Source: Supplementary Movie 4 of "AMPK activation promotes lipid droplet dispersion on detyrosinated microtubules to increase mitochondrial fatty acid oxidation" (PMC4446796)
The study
The authors load cultured cells, mainly Vero fibroblasts, with oleic acid so that they store fat in lipid droplets, then remove fatty acids and glucose. They study where the droplets go, how they move, and what microtubules and the energy sensor AMPK do in this.

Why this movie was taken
It tests the role of detyrosinated microtubules (alpha-tubulin lacking its last tyrosine). Per the text, loaded cells were kept 4 h in nocodazole to depolymerise microtubules, which was then washed out so they could regrow in glucose-free medium. Left panel: no glucose. Right panel: no glucose plus parthenolide (PTN), an inhibitor of the enzyme that removes the tyrosine. Live confocal imaging; red is Nile red (lipid droplets); the grey background looks like transmitted light (not stated). Microtubules are not labelled. Frames are about 41 s apart; the printed clock runs 0 to 119 min. Cell type (Vero, the paper's default) and drug dose (25 µM PTN in the matching figure) are not stated for the movie itself. No scale given.

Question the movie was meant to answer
How does the position of lipid droplets in the cell behave over two hours, and does it differ when parthenolide is present?

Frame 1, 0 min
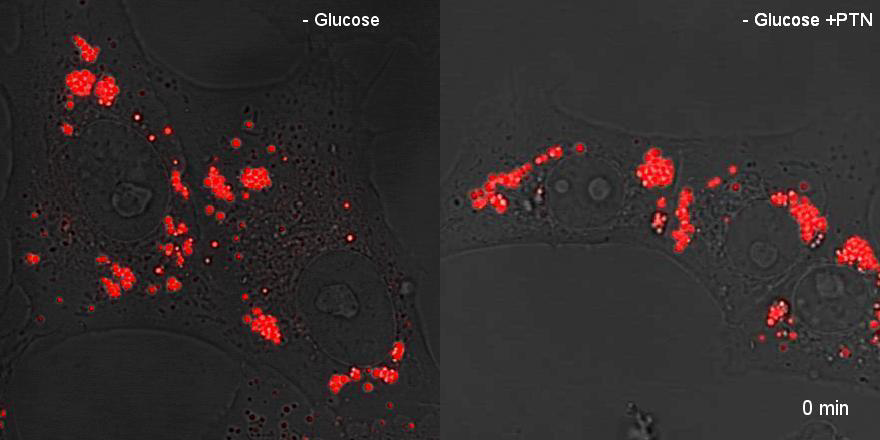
These cells have packed the oleic acid they were fed into lipid droplets, each a triglyceride core under a phospholipid monolayer. When glucose and external fatty acids run out, cells generally release fatty acids from such stores, and mitochondria oxidise them. Delivery should be easier if droplets spread out among the mitochondria, and in many cells motors carry droplets along microtubules: kinesins mostly outward, dynein toward the centre. Detyrosination marks long-lived microtubules, and kinesin-1 favours them in other systems. Nocodazole has erased the tracks, so regrowing microtubules must acquire this modification anew; parthenolide should leave them mostly tyrosinated, testing whether droplets need the modified tracks to disperse. Parthenolide also reacts with other proteins, so a difference would not by itself prove the mechanism.

At time zero, most stored fat in both conditions sits in tight, grape-like clusters, many of them beside the nuclei, with individual Nile red-stained droplets still distinguishable within them. That fits droplets that have aggregated and lost long-range transport, although one frame cannot show motion. The cells without parthenolide already hold more single droplets away from clusters, so each condition must be judged against its own start. Intact nuclei with clear nucleoli suggest that the cells tolerated the treatment. Microtubules and mitochondria are unlabelled, so their state is inferred.

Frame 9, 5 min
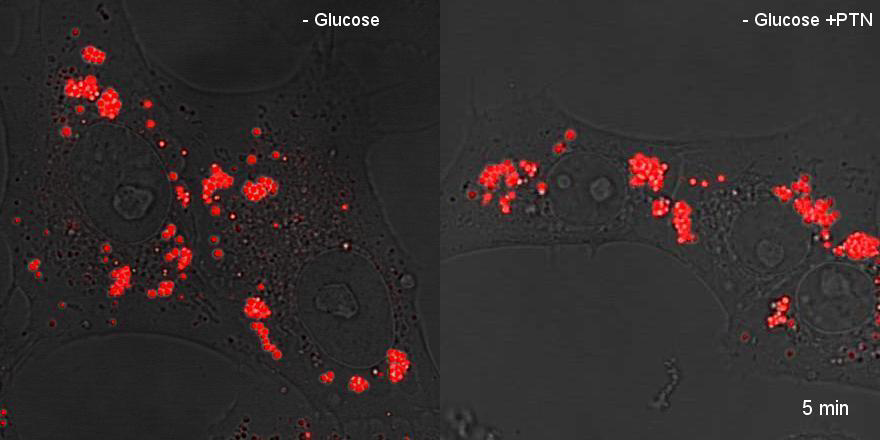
Droplet clusters are already being remodelled in both conditions, but the stored fat has not yet spread through either group of cells. Without parthenolide, a cluster beside the lower nucleus stays compact for most of the interval, begins to stretch near 4 min, and by 5 min has paid out a single file of droplets. Such a line suggests pulling along a linear track, probably by motors on a regrown microtubule, though droplets shifting through the focal plane could contribute. Clustering also continues: droplets along the edge of the same nucleus gather into a larger clump.

With parthenolide, droplets move too. An elongated cluster loosens into smaller groups, while a chain beside another nucleus breaks up and part of it rounds into a clump. Parthenolide therefore does not abolish local movement. In other cells, microtubules regrow within minutes of washout, whereas detyrosination builds up more slowly, so an early difference might not be expected.

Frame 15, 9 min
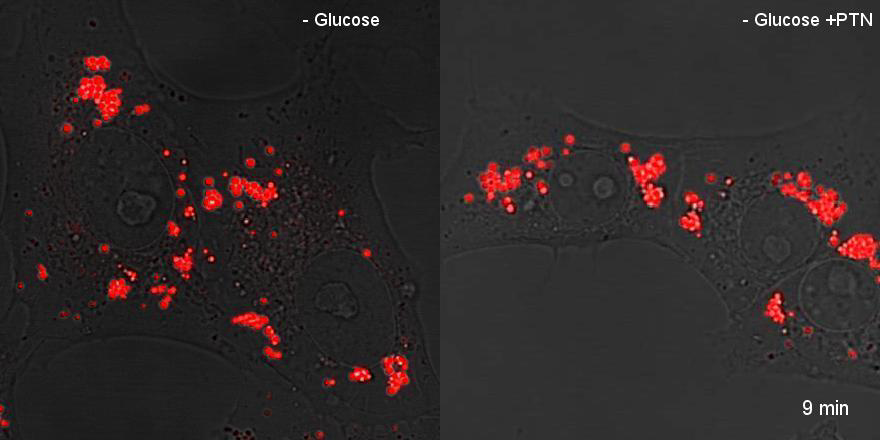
The cells keep pulling droplet clusters apart and letting them regroup, so local exchange continues without clear net dispersal in either condition. Without parthenolide, the file drawn out beside the lower nucleus does not go on to scatter: it shortens back into a clump by about 7 min, then the group stretches and splits again by 9 min. Between the two nuclei, one cluster splits in two at about 7 min: one part rounds into a tight ball beside the upper nucleus, while the other joins the neighbouring cluster by 9 min as a row. Two clusters above the upper nucleus merge. Fat is therefore swapped between clusters rather than freed. Such reversals would fit opposing motors, or motors working against droplet-to-droplet adhesion on a still sparse microtubule network, though cytoplasmic flow could contribute.

Parthenolide-treated cells do much the same. One large perinuclear cluster elongates and joins a smaller neighbour, and the column beside it separates into two groups, while the densest cluster stays packed. Nine minutes therefore reveals no convincing difference between conditions, and sampling every 41 s would miss brief, fast runs.

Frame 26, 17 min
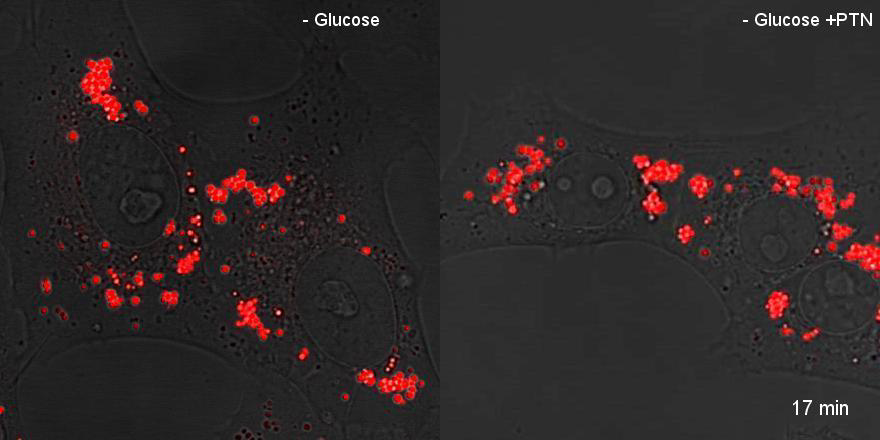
Cells in both conditions are still breaking some droplet clusters into smaller ones, but the pieces mostly stay near the nuclei. Without parthenolide, small droplets line up in a file along the upper nucleus by about 13 min, and the file is still there at 17 min, unlike the earlier one, which collapsed within minutes. Motors on a longer-lived microtubule running around the nucleus could hold such a line, though the nuclear surface may simply confine the droplets. The clump beneath this nucleus divides into several groups. Above it, however, the merged pair takes in the third cluster by 11 min, pinches in two near 13 min and closes again, making the largest store in these cells: early transport also gathers fat.

Parthenolide-treated cells also separate their droplets. The column between two nuclei splits by 12 min and its halves move apart, the arc over the middle nucleus parts at about the same time and loosens further, and a larger cluster divides near 15 min. The cluster beside the lowest nucleus instead rounds up and stays compact. Droplets therefore still separate with parthenolide present, so any effect on longer-range spreading has yet to show.

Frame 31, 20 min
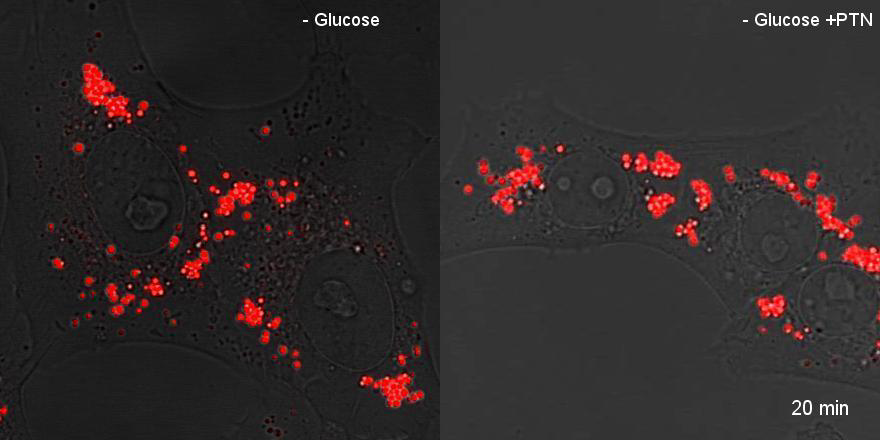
Without parthenolide, the cells are now drawing droplets out of the clusters in strings, though re-clustering still offsets much of the gain. The group beside the lower nucleus loosens at 18 min and stretches at 19. By 20 min its core has repacked, while several droplets trail from it along the nucleus. Motors pulling droplets off one by one against their adhesion to neighbours would produce this. The file beside the upper nucleus has persisted since about 13 min but keeps changing its spacing, so its droplets are not simply stuck; a lasting track remains a plausible guess. Between the nuclei, by contrast, separated pieces fuse near 20 min, even as small droplets lie free around them.

Parthenolide-treated cells also remodel: the joined clusters right of the leftmost nucleus separate, and a neighbouring clump stretches into a short chain, then bunches again. The clump beside the lowest nucleus stays packed. Their droplets remain mostly in clumps, but the cells without parthenolide began with more singles, so this is only a hint of a difference.

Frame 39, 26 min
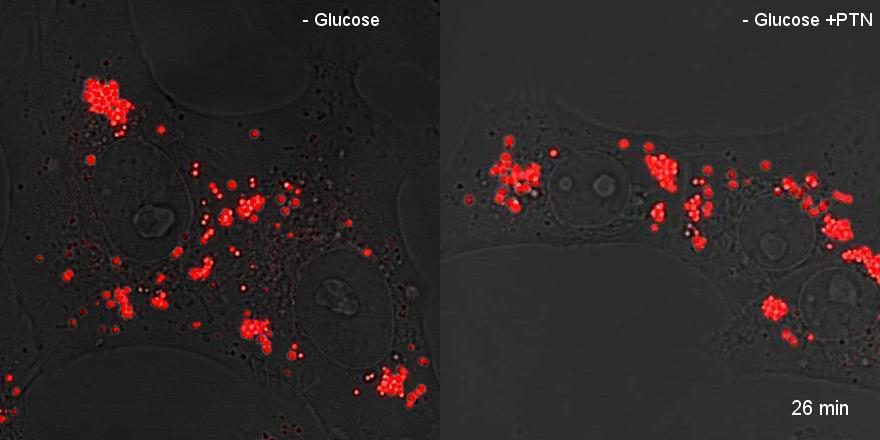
Both groups of cells are still trading droplets between clusters, and the parthenolide-treated cells now release more singles, which weakens the earlier hint of a difference. Beside their middle nucleus, one clump sheds droplets from about 22 min and opens into a loose column by 25 to 26 min. The arc over that nucleus also breaks into singles and small groups. Neighbouring clusters merge and stretch toward one another near 25 min; the upper one then repacks, leaving the lower one smaller, so it probably gained droplets. The clump beside the lowest nucleus stays tight.

Without parthenolide, the two-lobed topmost cluster contracts into one rounded mass by 23 min, while the cluster below the lower nucleus stretches in changing directions and splits off small groups by 26 min. The file along the upper nucleus breaks up near 25 min, so any track holding it was not permanent. Changing directions suit pulling by several motors against droplet adhesion, but most stored fat still lies near the nuclei.

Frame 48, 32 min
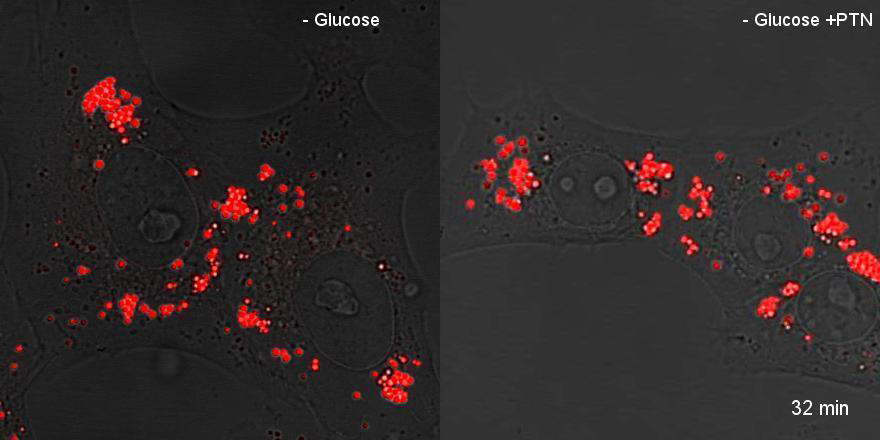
Parthenolide-treated cells are now opening clusters that had stayed packed, so their droplets can still detach while the drug is present. The clump beside the lowest nucleus holds together until about 28 min, then extends a short string of droplets along the nuclear edge at 29; by 31 min the string is a separate group. The large cluster right of the leftmost nucleus loosens from 30 min and spreads toward that nucleus. Motors on regrown, mostly tyrosinated microtubules could do this, though some droplets may have shifted in focal height. The cluster near the middle nucleus stretches into a chain, then partly repacks, and its densest neighbour stays tight.

Without parthenolide, the cells regroup as much as they release. The elongated cluster between the nuclei compacts, while droplets beneath the upper nucleus line up in a row by 31 to 32 min. A short chain trailing below the lower cluster breaks up. Neither condition shows clear long-range dispersal, so local separation alone does not distinguish them.

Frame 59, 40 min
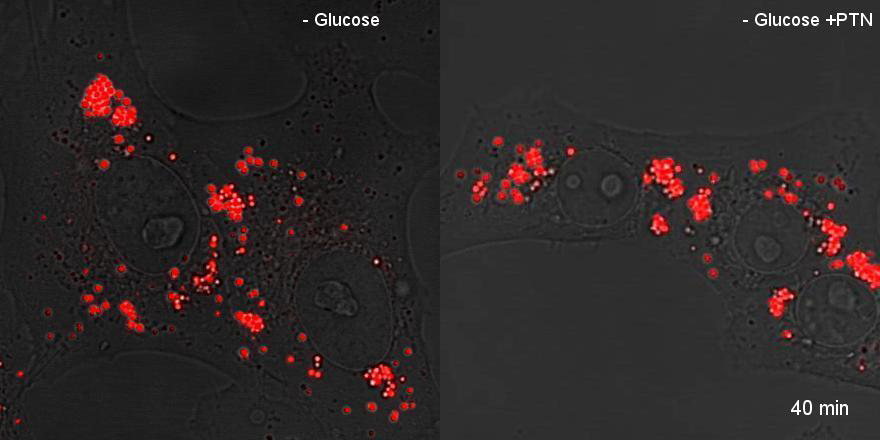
Without parthenolide, the cells now shed droplets from two sites faster than they regather them. The compact cluster under the lower nucleus opens from about 34 to 36 min, and by 40 min its core has partly repacked while several singles lie farther out toward the cell margin. The row beneath the upper nucleus also breaks into scattered singles and small groups. Repeated detachment by motors would explain this, and outward kinesin pulling is a plausible guess, but the topmost cluster ends more tightly packed, in two rounded lobes.

Parthenolide-treated cells still move droplets, yet more of the separations reverse. Pieces of the column between the left and middle nuclei gather into one compact clump by 38 min. The string released beside the lowest nucleus rejoins its parent clump, parts, then joins again by 40 min. The densest cluster, packed until now, stretches an arm over that nucleus without clearly releasing droplets. This is a first, modest divergence between conditions, still small enough to be ordinary cell-to-cell variation.

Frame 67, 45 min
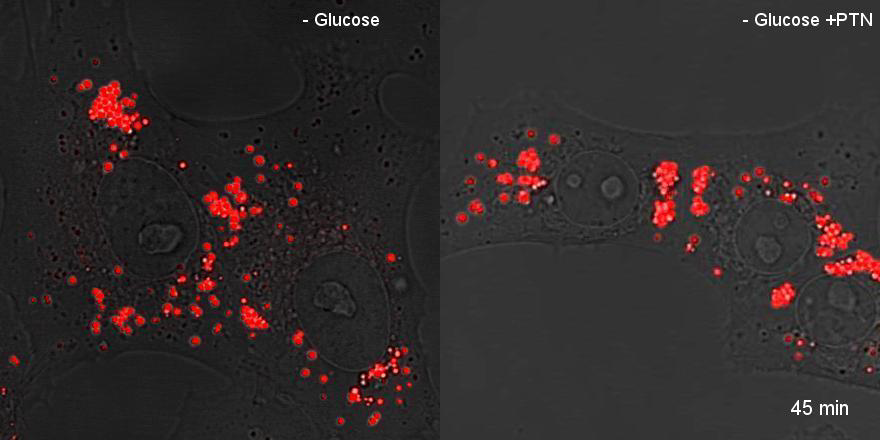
Cells without parthenolide keep breaking up fat stores around the lower nucleus. The cluster beneath it splits from about 42 min into a file hugging the nuclear edge and a looser outer group, and by 45 min both have thinned into short chains and singles. Splitting in two directions fits motors pulling on different tracks, though the nucleus may shape the inner file. The cluster between the nuclei opens into branches near 43 min and by 45 has only begun to draw its pieces back together. Re-clustering is clearer at the topmost store, whose two lobes fuse while a few droplets sit at its rim.

Parthenolide-treated cells are mixed. The group left of the leftmost nucleus loosens into scattered singles and small groups. Between the left and middle nuclei, however, two clusters join end to end and their neighbour stretches alongside, perhaps along similarly oriented tracks, without shedding many droplets. The clump beside the lowest nucleus rounds up again, while a few droplets appear below it whose source is unclear. The modest divergence persists but is not clearly stronger.

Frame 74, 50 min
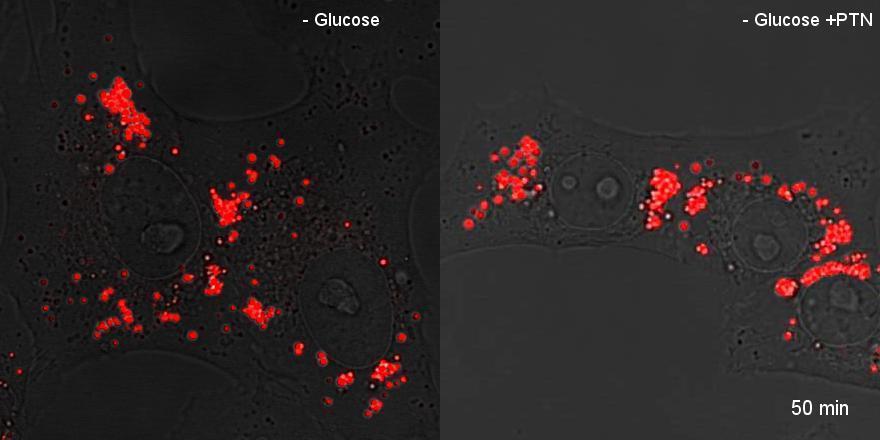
Cells in both conditions are reshaping clusters more than dispersing them, and some droplets freed earlier have been recaptured. Without parthenolide, the loose droplets beneath the lower nucleus gather into several small clumps spaced along it, and those below the upper nucleus form a short chain. The fused topmost cluster holds until about 47 min, then stretches toward the upper nucleus without clearly scattering. Motor pulling that fails to overcome adhesion could do this.

Parthenolide-treated cells also regather the scattered group beside the leftmost nucleus by 47 min. The next cluster drops a lower piece at 48 to 49 min that reconnects by 50, while its neighbour loosens and sheds a few singles. Over the lowest nucleus, the dense cluster breaks near 48 min, rejoins, and ends as an arc following the nuclear edge, nearly touching the neighbouring clump; a curved track or simple confinement could explain this shape. The modest divergence has not grown, so it remains inconclusive.

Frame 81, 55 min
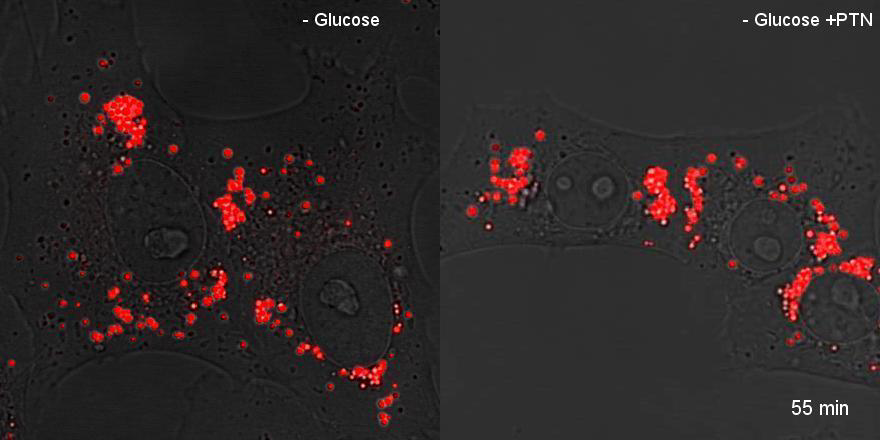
Parthenolide-treated cells exchange stored fat between clusters by joining and then splitting at a new place. Over the lowest nucleus, the clump joins the arc by 52 min to form one continuous band. The band breaks near its middle at about 54 min, and by 55 its left part, now larger than the original clump, has slid down the nuclear edge. Oppositely directed motors could pull such a band apart, with the nucleus guiding the pieces, so the earlier arc was not merely confined. The column nearest the middle nucleus fragments, then re-forms as a thin file at 55 min. Few droplets travel far.

Without parthenolide, the cells disperse some droplets beneath the upper nucleus into singles and small groups. Below the lower nucleus, the clumps shift outward, then by 55 min most lie in a crescent against the nucleus, with one group left outside. The topmost cluster loosens near 52 min but rounds up again. The difference between conditions remains modest.

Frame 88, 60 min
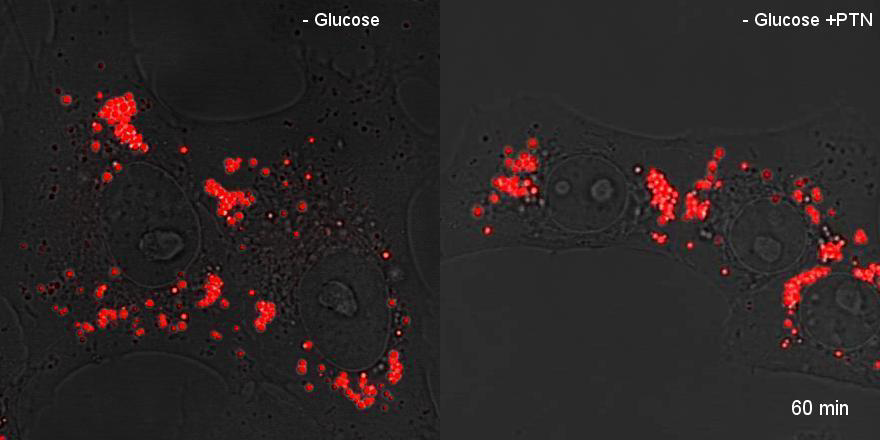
Cells without parthenolide are splitting clusters and shifting some droplets outward beneath one nucleus. Beneath the lower nucleus, the crescent first bunches, opens into a branching spray of droplets near 58 min, and by 60 has regrouped into separate clumps, several now standing off the nuclear edge. This fits motor pulling away from the nucleus, perhaps by kinesin, with adhesion reassembling the pieces. The cluster between the nuclei stretches and leaves a small upper group behind by 59 min, while the topmost cluster extends a tail toward its nucleus. Droplets below the upper nucleus stay dispersed.

Parthenolide-treated cells again undo a split: the band's left part divides by 56 min, stays apart for about three minutes, then rejoins at 59 as a few droplets trail along the nuclear edge. The column beside the middle nucleus also fragments and partly repacks. The cluster between middle and lowest nuclei shrinks, but defocused droplets beside it make true dispersal uncertain. The modest divergence persists; parthenolide still leaves local movement intact.

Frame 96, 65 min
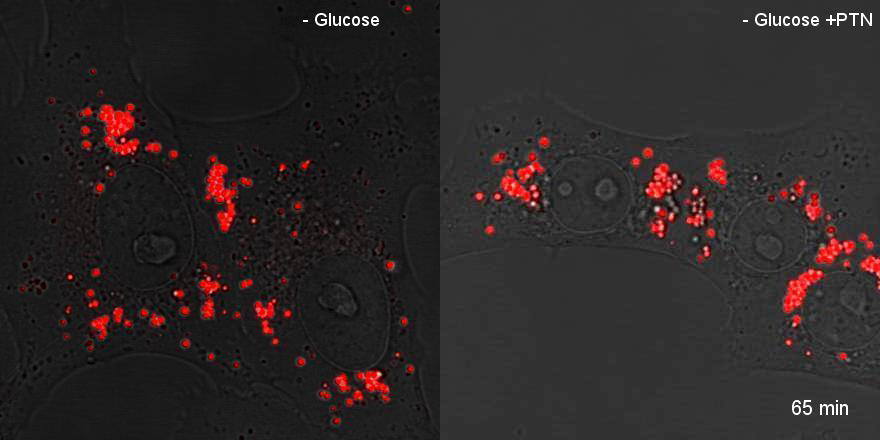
Without parthenolide, the cells are loosening several fat stores at once, including the stubborn topmost cluster. It divides into two lobes, stretches, and by 65 min releases a short row of droplets along the top of its nucleus. The cluster beneath that nucleus breaks into small groups from about 63 min, and the compact one beside the lower nucleus opens late. Motors overcoming droplet adhesion would explain this, but recapture continues: the cluster between nuclei takes its upper group back, and droplets along the lower nucleus gather beneath it.

Parthenolide-treated cells also loosen the two columns between the left and middle nuclei, though droplets without clear Nile red signal among them suggest some have only shifted in height. Over the lowest nucleus, the band thickens toward a compact clump, its end coming close to the cluster above without visibly giving up droplets. That cluster breaks in two at about 62 min and closes again by 65, larger than at 60, so its earlier shrinkage was not lasting dispersal. The modest divergence persists.

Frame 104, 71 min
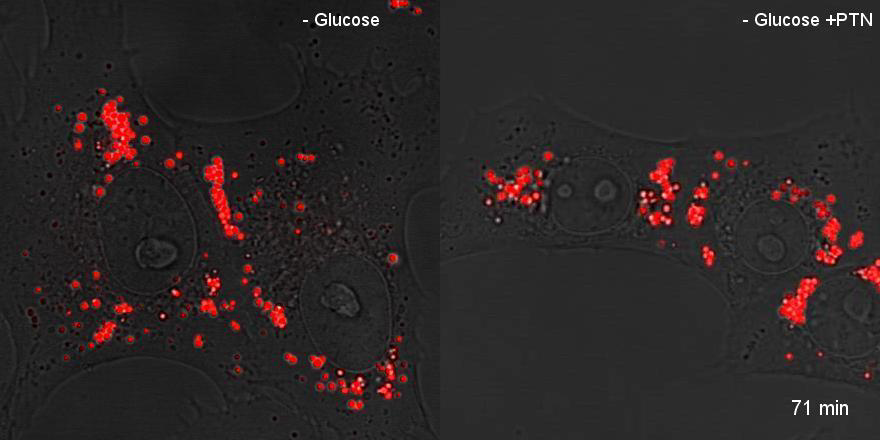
Cells without parthenolide are drawing compact fat stores into lines and scattering one of them. The cluster between the nuclei nearly separates into two masses at 69 min, then stretches by 70 to 71 into a straight file toward the lower nucleus. Motors pulling along a shared microtubule, or a bundle, would explain this alignment. The cluster beside that nucleus also pays out a chain, while the band beneath it splits by 68 min and ends as small groups and singles along the nuclear edge; some paler droplets there may have changed height. The topmost cluster elongates but mostly holds together.

Parthenolide-treated cells also disperse a small clump above the middle nucleus into singles, and the cluster to its lower right loosens into a chain along the nucleus before partly regrouping. The two columns touch at 69 min and part again. The clump over the lowest nucleus only changes shape, widening away from the nucleus without breaking up. Stored fat therefore spreads somewhat more without the drug, but the difference remains modest.

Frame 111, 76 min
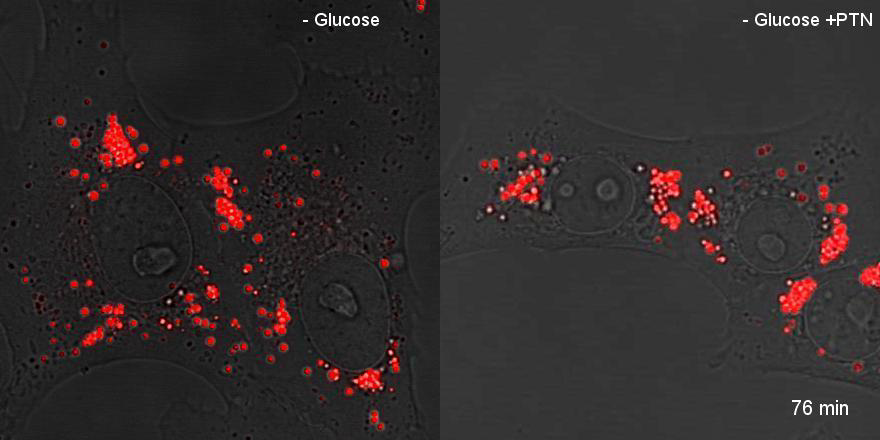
Without parthenolide, the cells turn part of the aligned fat store back into clumps while continuing to release singles. The straight file between the nuclei breaks by 72 min. Its lower piece stretches a tail toward the lower nucleus, then retracts most of it by 74, leaving one droplet behind. Any shared track was therefore brief, and motor pulling seems to have freed that droplet while adhesion reclaimed the rest. Beneath the upper nucleus, groups divide into scattered small groups and singles by 75. Below the lower nucleus, by contrast, a thin row along the nuclear edge gathers into a compact clump by 74, while a droplet pair moves farther outward. The topmost cluster tightens again.

Parthenolide-treated cells mostly repack: the chain beside the middle nucleus splits near 74 min and becomes a dense clump by 76, and the clump over the lowest nucleus rounds up. A few singles line up beside the leftmost cluster, so release continues. The modest divergence persists.

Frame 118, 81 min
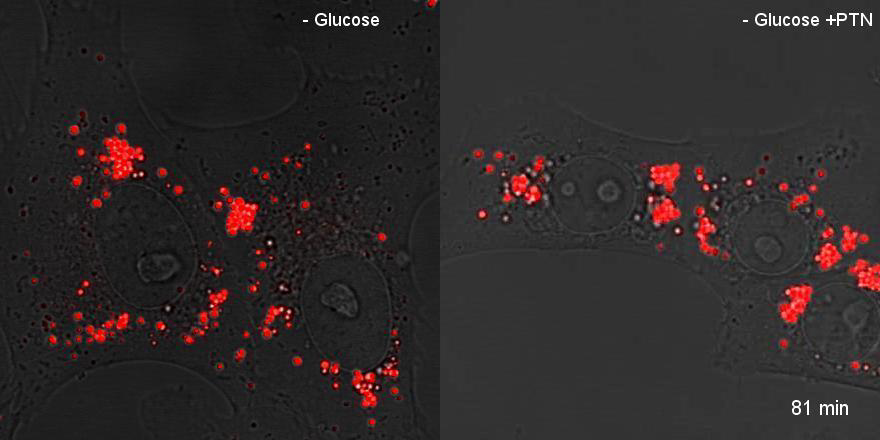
Parthenolide-treated cells now divide fat stores that had just repacked, so the drug still leaves short-range separation intact. The dense clump beside the middle nucleus loosens around 79 min and parts into two groups by 80, so its compaction was brief. The two columns between the left and middle nuclei join through a bridge at 77 min, then separate: one resolves into two clumps, while the other becomes a thin file beside the middle nucleus. Opposing pulls on droplets that adhere to each other could make and break such a bridge. The clump over the lowest nucleus stays packed.

Without parthenolide, the cells spread the clump under the lower nucleus along the nuclear edge from about 77 min; by 81 it is a looser group with droplets reaching outward. Beside that nucleus, another cluster opens into small groups. Yet the store between the nuclei pinches into an hourglass, then fuses into one mass by 80, suggesting adhesion can win even after near-separation. The difference in dispersal remains modest and did not grow here.

